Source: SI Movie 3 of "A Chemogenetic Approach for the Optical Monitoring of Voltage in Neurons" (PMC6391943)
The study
The authors attach a synthetic dye based on nile red to a small protein tag (ACP) anchored on the outer surface of chosen cells, and test it as an optical indicator of membrane voltage in HEK293T cells and in cultured dorsal root ganglion (DRG) sensory neurons.

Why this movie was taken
It tests the tethered dye in neurons that are not stimulated (no current injection). A long-term DRG culture (probably mouse; species not stated) expresses ACP-GPI, labelled with CoA-PEG11-NR (STeVI1). Top: greyscale wide-field epifluorescence of the dye, with a clock in seconds; brighter means more dye signal, and a drop in intensity is read as depolarization. Bottom: fluorescence change (dF/F, %) measured from the cell body membrane, plotted against time; the grey trace is drawn in full from the start and the black dot marks the current frame. Single trial, no averaging, 100 frames per second, 0.00 to 2.16 s. A small white mark at the right edge may be a scale bar; its length is not given.

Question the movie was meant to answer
Does the fluorescence of the labelled neuron change over time without stimulation, and if so, how and where?

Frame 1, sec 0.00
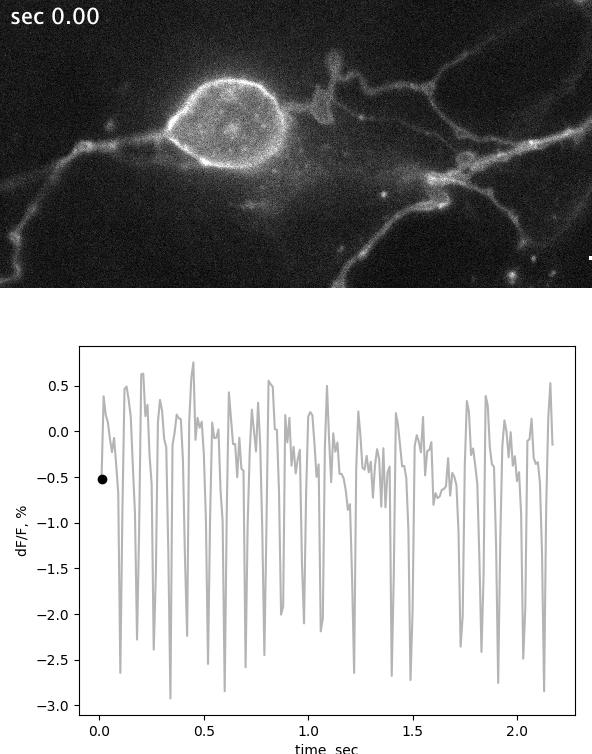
The cell is a cultured sensory neuron from a dorsal root ganglion, whose normal job is to carry touch, temperature or pain signals as action potentials: sodium channels open and depolarize the membrane, then potassium channels restore it. It displays ACP on a GPI lipid anchor, so the tethered nile red dye sits in the outer leaflet of the plasma membrane, where it can sense the voltage across it. The dye outlines the soma as a sharp rim and continues along processes from both ends, as expected for surface labelling; the fainter signal inside the outline is probably out-of-focus membrane above and below, perhaps with some internalized dye. Some of the neighbouring neurites may belong to other cells.

With no current injected, the test is whether the neuron fires by itself. DRG somata are usually quiet at rest, though injured or long-cultured ones can become spontaneously active. The pre-drawn trace already shows about twenty brief dips of 2–3%, which suggests repeated spikes. At this moment the soma membrane reads about −0.5%, well short of those dips. That could be a mild depolarization or the tail of an earlier spike, but one noisy sample cannot decide. Changes this small will hardly show by eye in the image.

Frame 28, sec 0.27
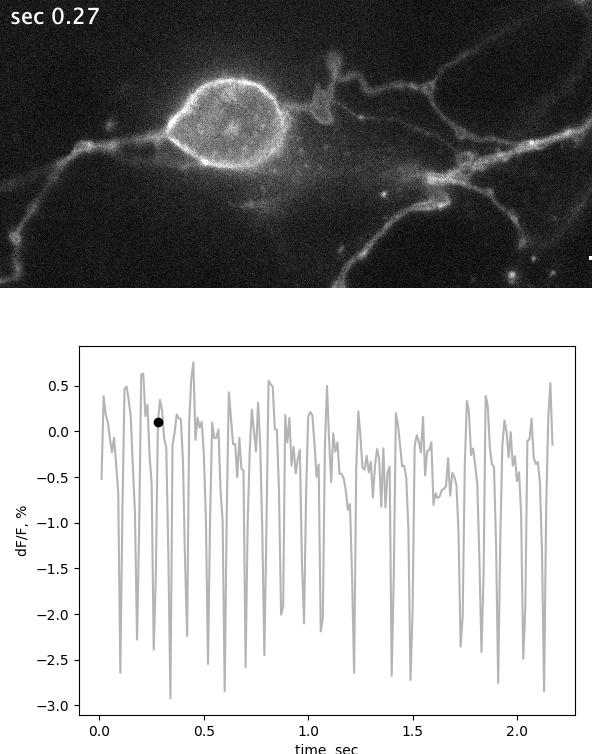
The neuron is firing repeatedly with no injected current. The soma membrane signal dips three times, by about 2.3–2.6%, near 0.09, 0.17 and 0.25 s, a rate of roughly 12 per second. It is now back at about +0.1% and still rising from the third dip. The opening −0.5% sample, followed at once by a rise to about +0.4%, now looks more like the tail of an earlier spike.

The spikes also involve the cell's processes. In the same exposures, the process at the tapered pole dims by about 3%, the one at the opposite pole by about 5%, and the neurite bundle it joins by about 2%. Neurites below that bundle stay flat, so they probably belong to another, silent cell, and their steadiness rules out flicker of the lamp. The percentages are not comparable voltages, because out-of-focus and internal dye dilutes the soma signal and the bundle may include silent neurites. Soma and processes change within the same 10 ms sample, so the site where each spike begins is not resolved.

Between dips the signal peaks near +0.4 to +0.6%, then drifts down and plunges. This suggests that potassium current hyperpolarizes the membrane after each spike, then a slow inward current, perhaps persistent sodium or HCN, brings it back to threshold. DRG neurons usually form few synapses on one another, so an intrinsic pacemaker is likely but not shown. Each 10 ms sample probably blurs and underestimates the spike. The soma keeps its shape and position, which argues against movement.

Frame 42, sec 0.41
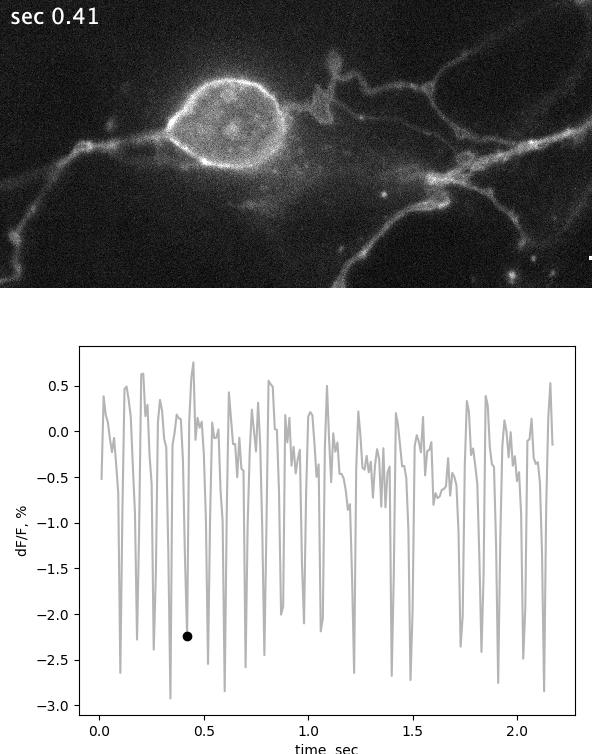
The neuron fires twice more, and this frame catches it in the middle of a spike: the soma membrane reads about −2.25%, so the dye is reporting strong depolarization. The previous spike bottomed near 0.33 s at about −2.9%. The five spikes so far are each about 80 ms apart, and such even spacing favours an intrinsic pacemaker over irregular synaptic input, though rhythmic drive is not excluded.

Each cycle is lopsided. The signal slides from about +0.2% at 0.29 s to −1.35% at 0.32 s and its trough at 0.33 s, then recovers to −0.15% within one sample. This fits a gradual ramp to threshold, sodium channels opening, then rapid repolarization, probably by potassium channels. The differing depths may only reflect how each brief spike falls within the 10 ms exposures.

After the fourth spike the signal peaks at only about +0.2%, weaker than the earlier rebounds, yet the next spike comes on time. The afterhyperpolarization I proposed is therefore less certain.

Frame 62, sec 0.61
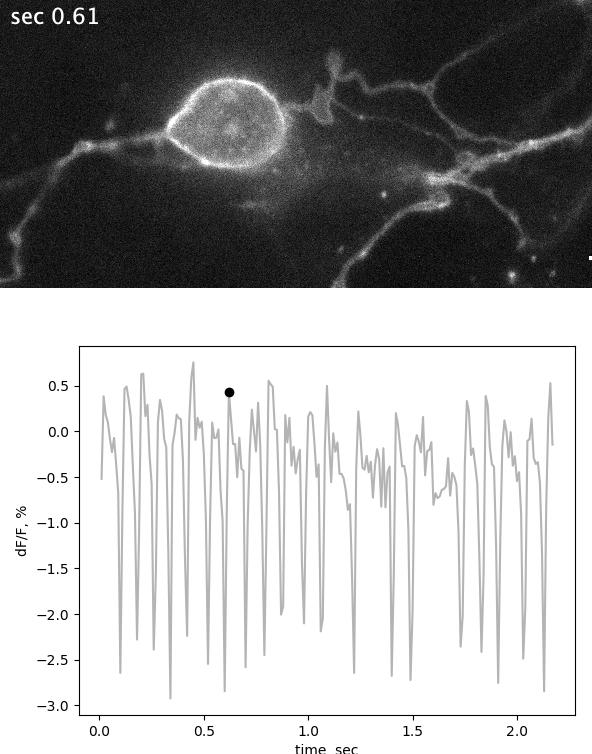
The neuron fires two more spikes without stimulation, and this frame catches it just after the seventh. The soma membrane signal dips to about −2.5% at 0.51 s and −2.8% at 0.59 s, then recovers to about +0.4% here, so the membrane has repolarized within about 20 ms.

The rhythm is slightly less even than before: the sixth spike comes about 100 ms after the fifth, the seventh about 80 ms later. The longer wait follows the largest rebound so far (+0.75% at 0.44 s), the shorter one a weak rebound (about +0.1%). A deeper afterhyperpolarization could delay the next spike, but an earlier rebound of about +0.6% brought no delay, and 20 ms is only two samples.

Before both spikes the signal hovers near zero, then falls at an increasing rate, reaching −1.0% at 0.58 s. So the approach to threshold is probably a slow, near-balanced phase followed by regenerative sodium entry, rather than the steady ramp I described.

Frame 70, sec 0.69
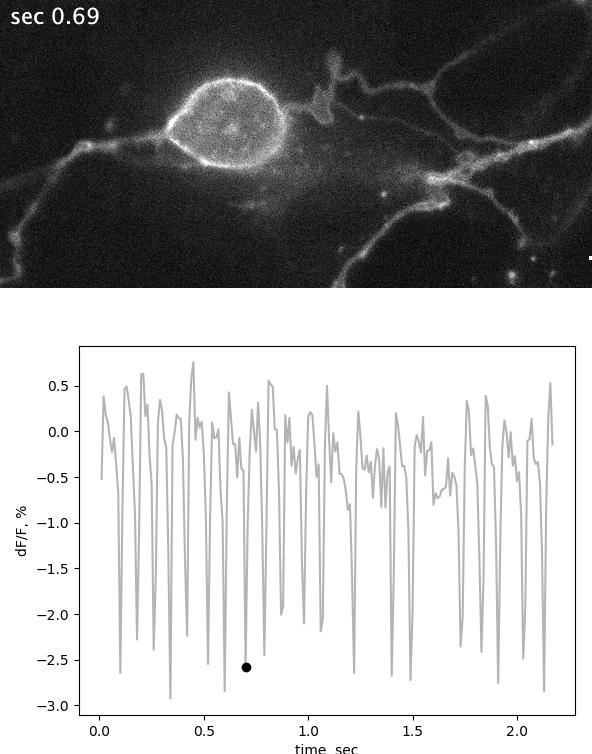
The neuron fires its eighth spike, caught at its trough here: the soma membrane reads about −2.6%, a strong depolarization similar to earlier spikes. It follows the seventh by about 100 ms, so the neuron is still pacing itself at about 10–12 spikes per second, with small variations in timing.

The rebound fades from +0.4% to about −0.1% within 30 ms, as expected if potassium conductance is shutting off. The signal then wavers between about −0.1 and −0.5% until the spike. Subthreshold voltage oscillations precede firing in some DRG neurons, but these wobbles are no larger than the noise.

The spike itself is abrupt, from −0.4 to −2.6% in a single sample. The accelerating fall I described before spike seven is therefore not a constant feature; here sodium channel activation may have fitted within one exposure. This 100 ms wait follows only a moderate rebound, which weakens the link between rebound size and delay.

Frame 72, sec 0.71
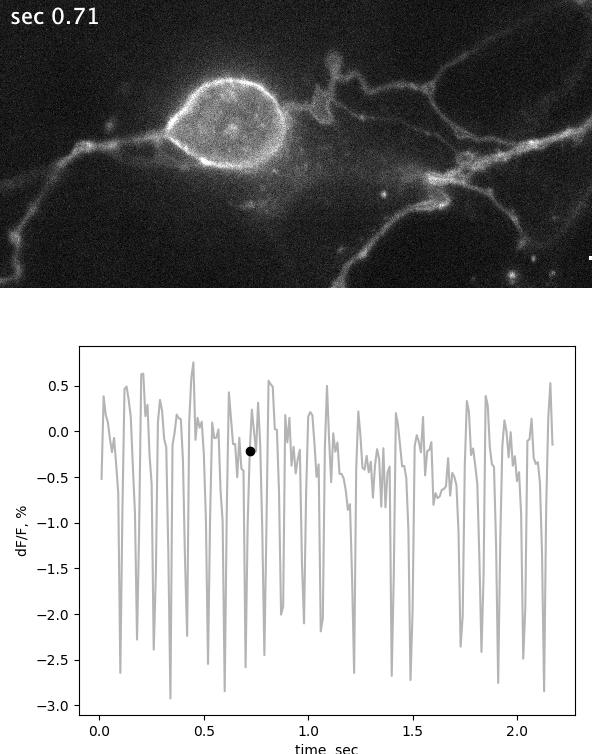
The neuron repolarizes after its eighth spike. The soma membrane signal climbs from −2.6% to −1.0% and then to −0.2% over two 10 ms samples, so most of the depolarization is gone within 20 ms. Sodium channel inactivation and voltage-gated potassium current are the likely causes, though the dye reports only the voltage, not the currents. The signal has not yet risen above zero, so there is no sign so far of an afterhyperpolarization.

This spike has the opposite asymmetry to the fourth: it fell in one sample and recovers over two. My earlier claim that each cycle has a slow onset and fast recovery therefore does not hold for every spike. The −1.0% sample may simply catch the spike's tail, since a spike of a few milliseconds can straddle two exposures. Some DRG neurons, especially nociceptors, do have broad spikes with a slow repolarizing shoulder, but this sampling rate cannot tell the two apart.

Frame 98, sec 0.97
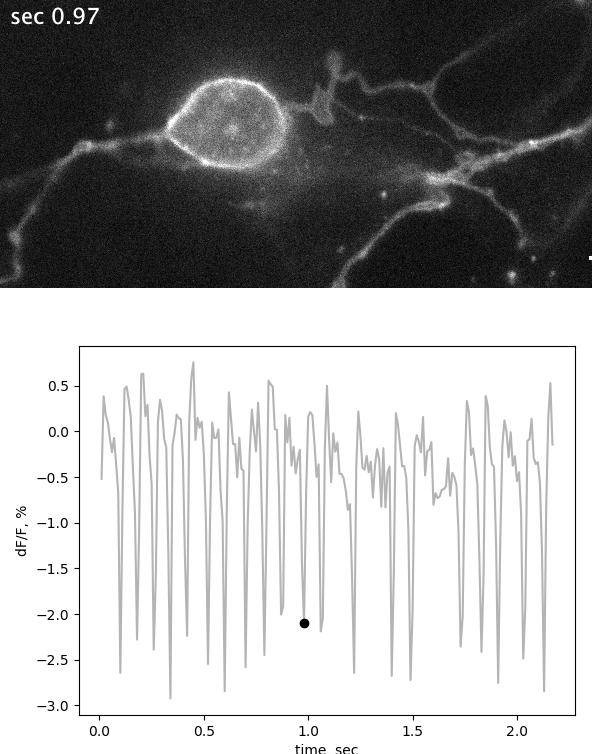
The neuron fires three more spikes without stimulation, the ninth to the eleventh, and this frame catches the eleventh at its trough, about −2.1%. The intervals are about 90, 80 and 110 ms, so the pacing continues with modest jitter. The longest wait follows a weak rebound (about +0.2%) and the shortest a strong one (about +0.55%), so rebound size does not set the delay. During that long wait, the soma signal slips to about −0.45%, possibly a slow depolarization toward threshold, though close to noise.

The tenth spike is informative: the soma stays near −2% for two consecutive samples, 0.86 and 0.87 s. A spike of a few milliseconds split between two exposures should give two clearly shallower dips, so the depolarization probably outlasts 10 ms. This favours the broad spike I left open earlier, as in some nociceptors, where slow sodium and calcium currents sustain a shoulder. A long final ramp or two closely paired spikes remain possible, and the cell type is not shown.

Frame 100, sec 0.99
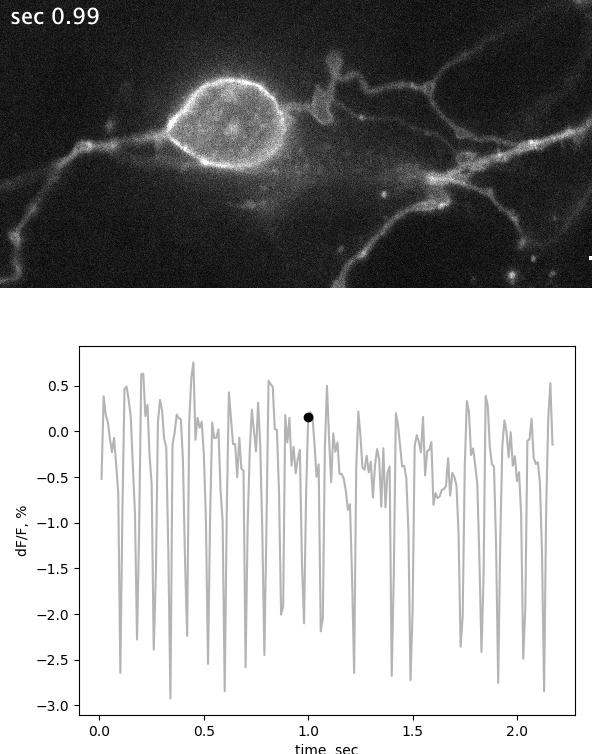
The neuron repolarizes after its eleventh spike. The soma membrane signal climbs from −2.1% to about −0.7% and then to +0.15% in two 10 ms samples, while the soma and its processes keep their shape. Potassium current and sodium channel inactivation probably end the spike, as before.

The recovery is spread over two samples, as after spike eight, so part of the depolarization falls in a second exposure. The shallow −2.1% trough therefore need not mean a smaller spike. A repolarizing shoulder would fit, but so would a brief spike's tail, so this adds little to the case for a broad spike.

The membrane now reads about 0.3–0.6% above its pre-spike level, in the direction expected of an afterhyperpolarization, though barely beyond the noise. At 0.71 s I judged this against zero dF/F, but zero is not a known resting voltage; the pre-spike level is the better reference.

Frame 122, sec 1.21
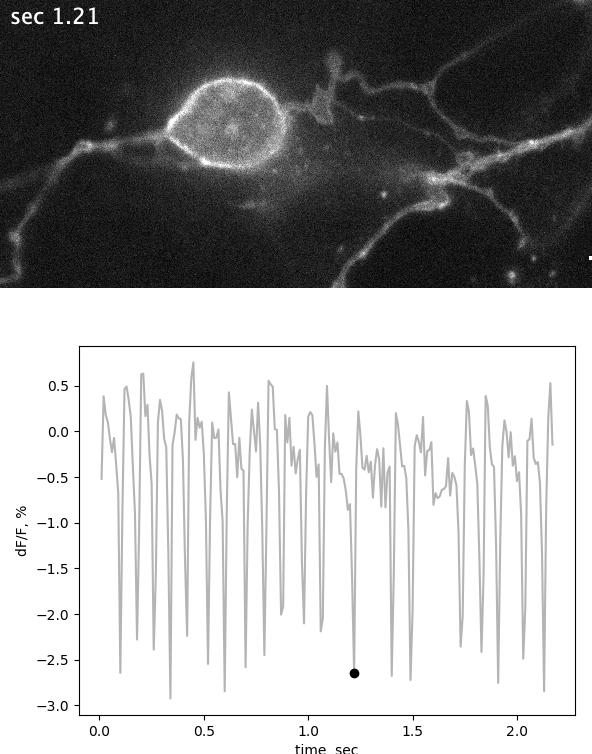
The neuron's pacing falters: the twelfth spike comes on time, about 80 ms after the eleventh, but the thirteenth takes about 160 ms, the longest wait so far. This frame catches it at its trough, about −2.65%. Midway through the wait, when a spike was due, the soma membrane shows only subthreshold signal.

The delay contains the clearest slow approach to threshold yet: the soma signal slides from about −0.1% to −0.85% over roughly 60 ms, then plunges within the next 20–30 ms. A small net inward current probably depolarizes the membrane until sodium entry becomes regenerative. The delay itself could come from accumulated sodium channel inactivation or from a lingering potassium current that slowed the climb. Threshold need not have risen: earlier spikes seemed to take off from about −0.4%, but they could have passed −0.85% unseen within one 10 ms exposure. The soma's between-spike signal has also sunk slightly since the start, so levels far apart in time are not directly comparable, but that drift is too slow to make the slide.

The twelfth spike, like the tenth, holds near −2% for two samples (1.05 and 1.06 s), which strengthens the case for a broad spike.

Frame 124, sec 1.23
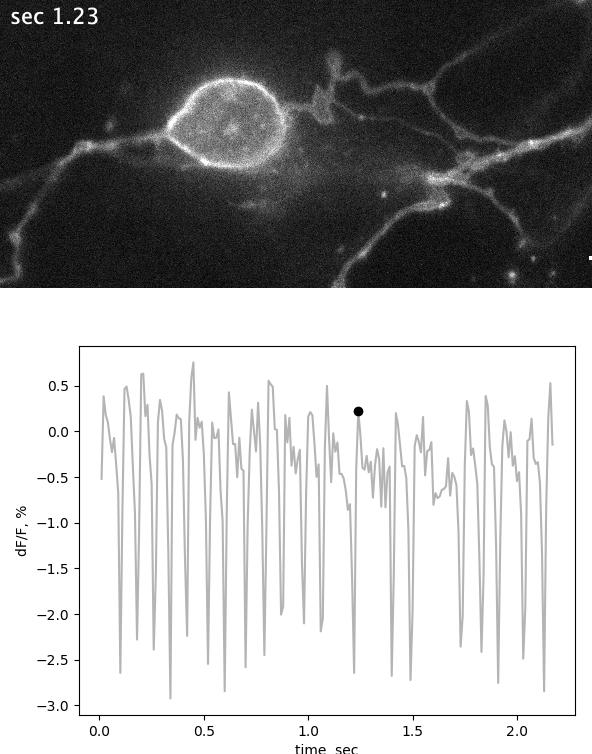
The neuron repolarizes after its thirteenth spike, and quickly. The soma membrane signal rises from −2.65% to about −0.4% in one 10 ms sample, then to about +0.2% here, while the soma and its processes keep their shape. Potassium current and sodium channel inactivation probably drive this, as after earlier spikes.

The recovery also erases the slow slide that preceded the spike: the membrane now reads about 1% above the −0.85% from which it took off. A steady baseline drift would not reverse within 20 ms, so most of that slide was probably real depolarization, which the spike has now reset. Whether the membrane has gone below rest is less clear, because the signal is only about 0.3% above its level early in that long wait.

This spike also spreads over two exposures, but its extra sample (−1.6%) comes before the trough rather than after it. A long repolarizing shoulder is therefore not needed here, and part of the width may be the approach to threshold rather than the spike itself.

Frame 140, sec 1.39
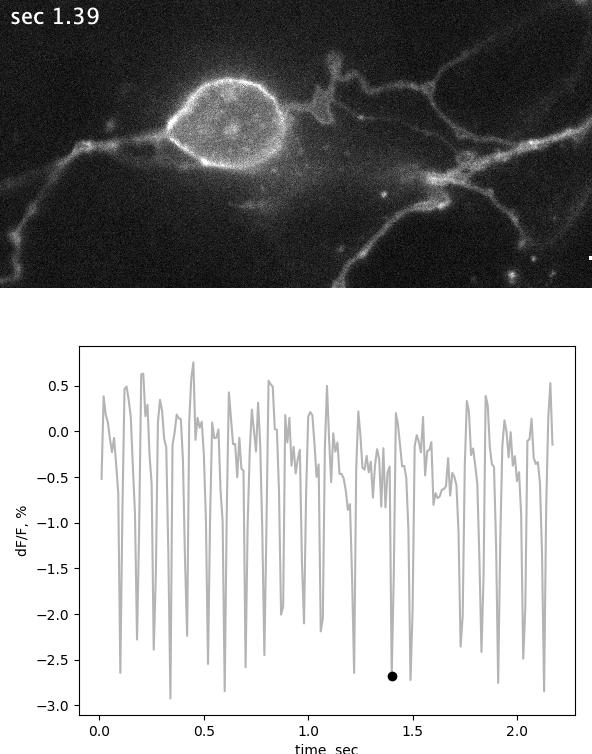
The neuron stays silent for about 180 ms, its longest pause yet, then fires its fourteenth spike, caught here at about −2.7%. Two successive waits of roughly double the usual 80–90 ms suggest skipped beats in the pacing rather than simple jitter. The full-sized spike shows that excitability is not failing outright.

The soma signal falls from +0.2% to about −0.4% within 30 ms, then hovers there, so the last spike's reset was briefer than I implied. The membrane probably sat just below threshold, with inward and potassium currents nearly balanced, although baseline drift could also lower the signal.

Late in the wait, the soma signal swings between about −0.2% and −0.8% in consecutive samples. The cell's processes do not swing with it, so this is probably noise. In compressed rat ganglia, spontaneously active DRG neurons oscillate below threshold at about 78 Hz [PMC3081829], too fast for 100 frames per second to follow, so such oscillations are neither seen nor excluded here. The spike launches from about −0.4% in one sample, without the slow slide seen before spike thirteen, so that ramp is not required for firing.

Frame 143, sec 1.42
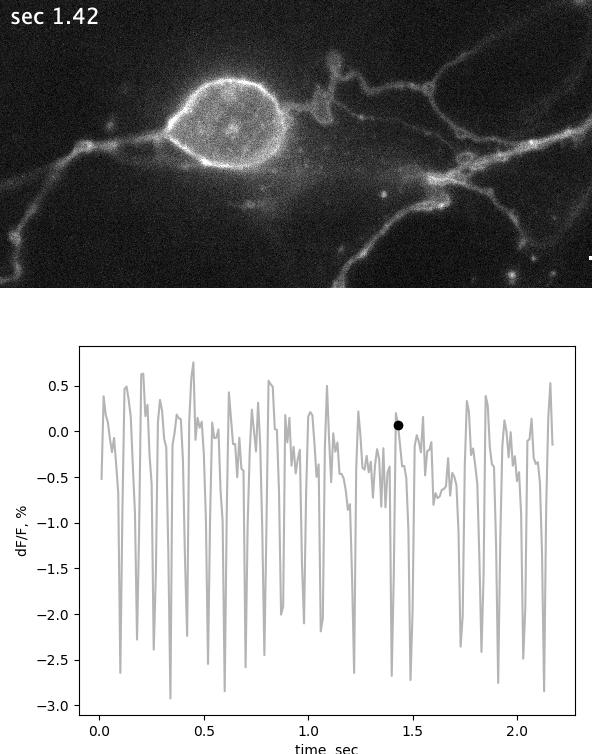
The neuron repolarizes after its fourteenth spike, probably through potassium current and sodium channel inactivation as before. The soma membrane signal climbs from −2.7% to about −1.55%, then to +0.2% over two 10 ms samples, and slips to about +0.05% here. It overshoots the roughly −0.4% level of the long wait by about 0.6%, which fits a brief afterhyperpolarization; the small decline since is within noise.

This spike helps reconcile the earlier shapes. Relative to the level before each spike, its two samples add up to about 3.4%, not far from the total for spike ten (two samples near −2%), so both could be one similar waveform caught at different phases of the exposure. None of the fourteen spikes so far fits within one exposure: the deepest sample holds only about 40–70% of each dip, whereas a spike of a few milliseconds would often put nearly all of it in one sample. The dye itself is fast, with a reported main time constant of about 1.9 ms [PMC6739974], so it adds little to this width. The depolarization around each spike therefore probably lasts about 10 ms or more, although part of that may be the approach to threshold.

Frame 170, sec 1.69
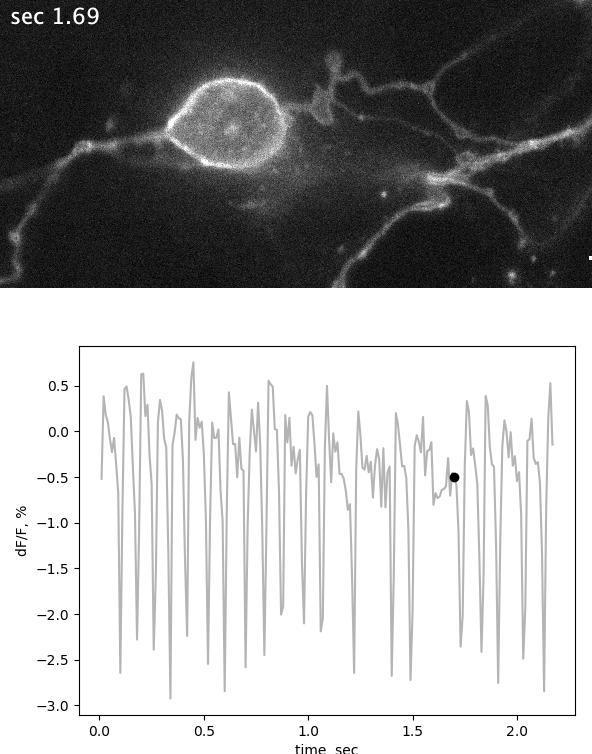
The neuron returns to its usual rhythm for one beat and then pauses again. The fifteenth spike comes about 90 ms after the fourteenth, reaches about −2.7% near 1.48 s, and has repolarized by 1.51 s. No spike follows through 1.69 s, so the silence has lasted about 210 ms, longer than any before.

Around 1.59 s, when the next spike was roughly due, the soma membrane signal drops from about −0.1% to −0.8%, stays near −0.6 to −0.7% for about 50 ms, then wavers around −0.5%. The cell's own processes dim over the same period by a similar share of their spike size, roughly a fifth, while the silent neighbouring neurites do not. A sustained subthreshold depolarization is therefore much more likely than a baseline shift. The drop looks abrupt in the soma, but the processes seem to start dimming some 30–50 ms earlier, so the onset may be more gradual. A potassium current such as Kv7 may balance the inward current, while partial sodium channel inactivation raises threshold; in cultured rat nociceptor-like neurons, blocking Kv7 current causes depolarization and repetitive firing [PMC5468463]. A brief spike failing to invade the soma would not explain the plateau.

The plateau does not by itself argue against a fixed threshold. Most earlier spikes passed through about −0.6 to −1.5% in the sample before their trough, so a threshold slightly beyond the plateau would fit.

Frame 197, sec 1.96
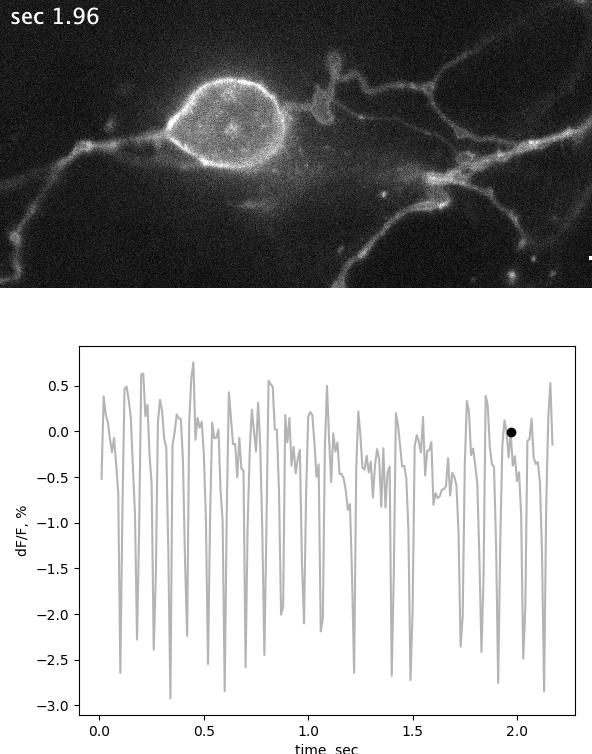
The neuron breaks its longest silence, about 240 ms, and resumes regular firing. Spikes sixteen to eighteen bottom near 1.72, 1.82 and 1.90 s at about −2.35, −2.4 and −2.75%. The soma membrane is now back near zero, between spikes.

The sixteenth spike resets the membrane: the soma signal rises to about +0.3% by 1.75 s, roughly 0.9% above the earlier plateau near −0.6 to −0.7%. That makes a baseline shift a weaker explanation for the plateau, and real subthreshold depolarization more likely.

Before that spike the signal eases back toward −0.45%, then falls with increasing speed over about 30 ms. A slight repolarization could let sodium channels recover from inactivation until inward current wins again, though the easing is small compared with the noise. The return to 80–100 ms intervals shows that the pauses were reversible. They last about two or three normal cycles, which is compatible with skipped beats of an ongoing oscillation, but three pauses are too few to establish it.

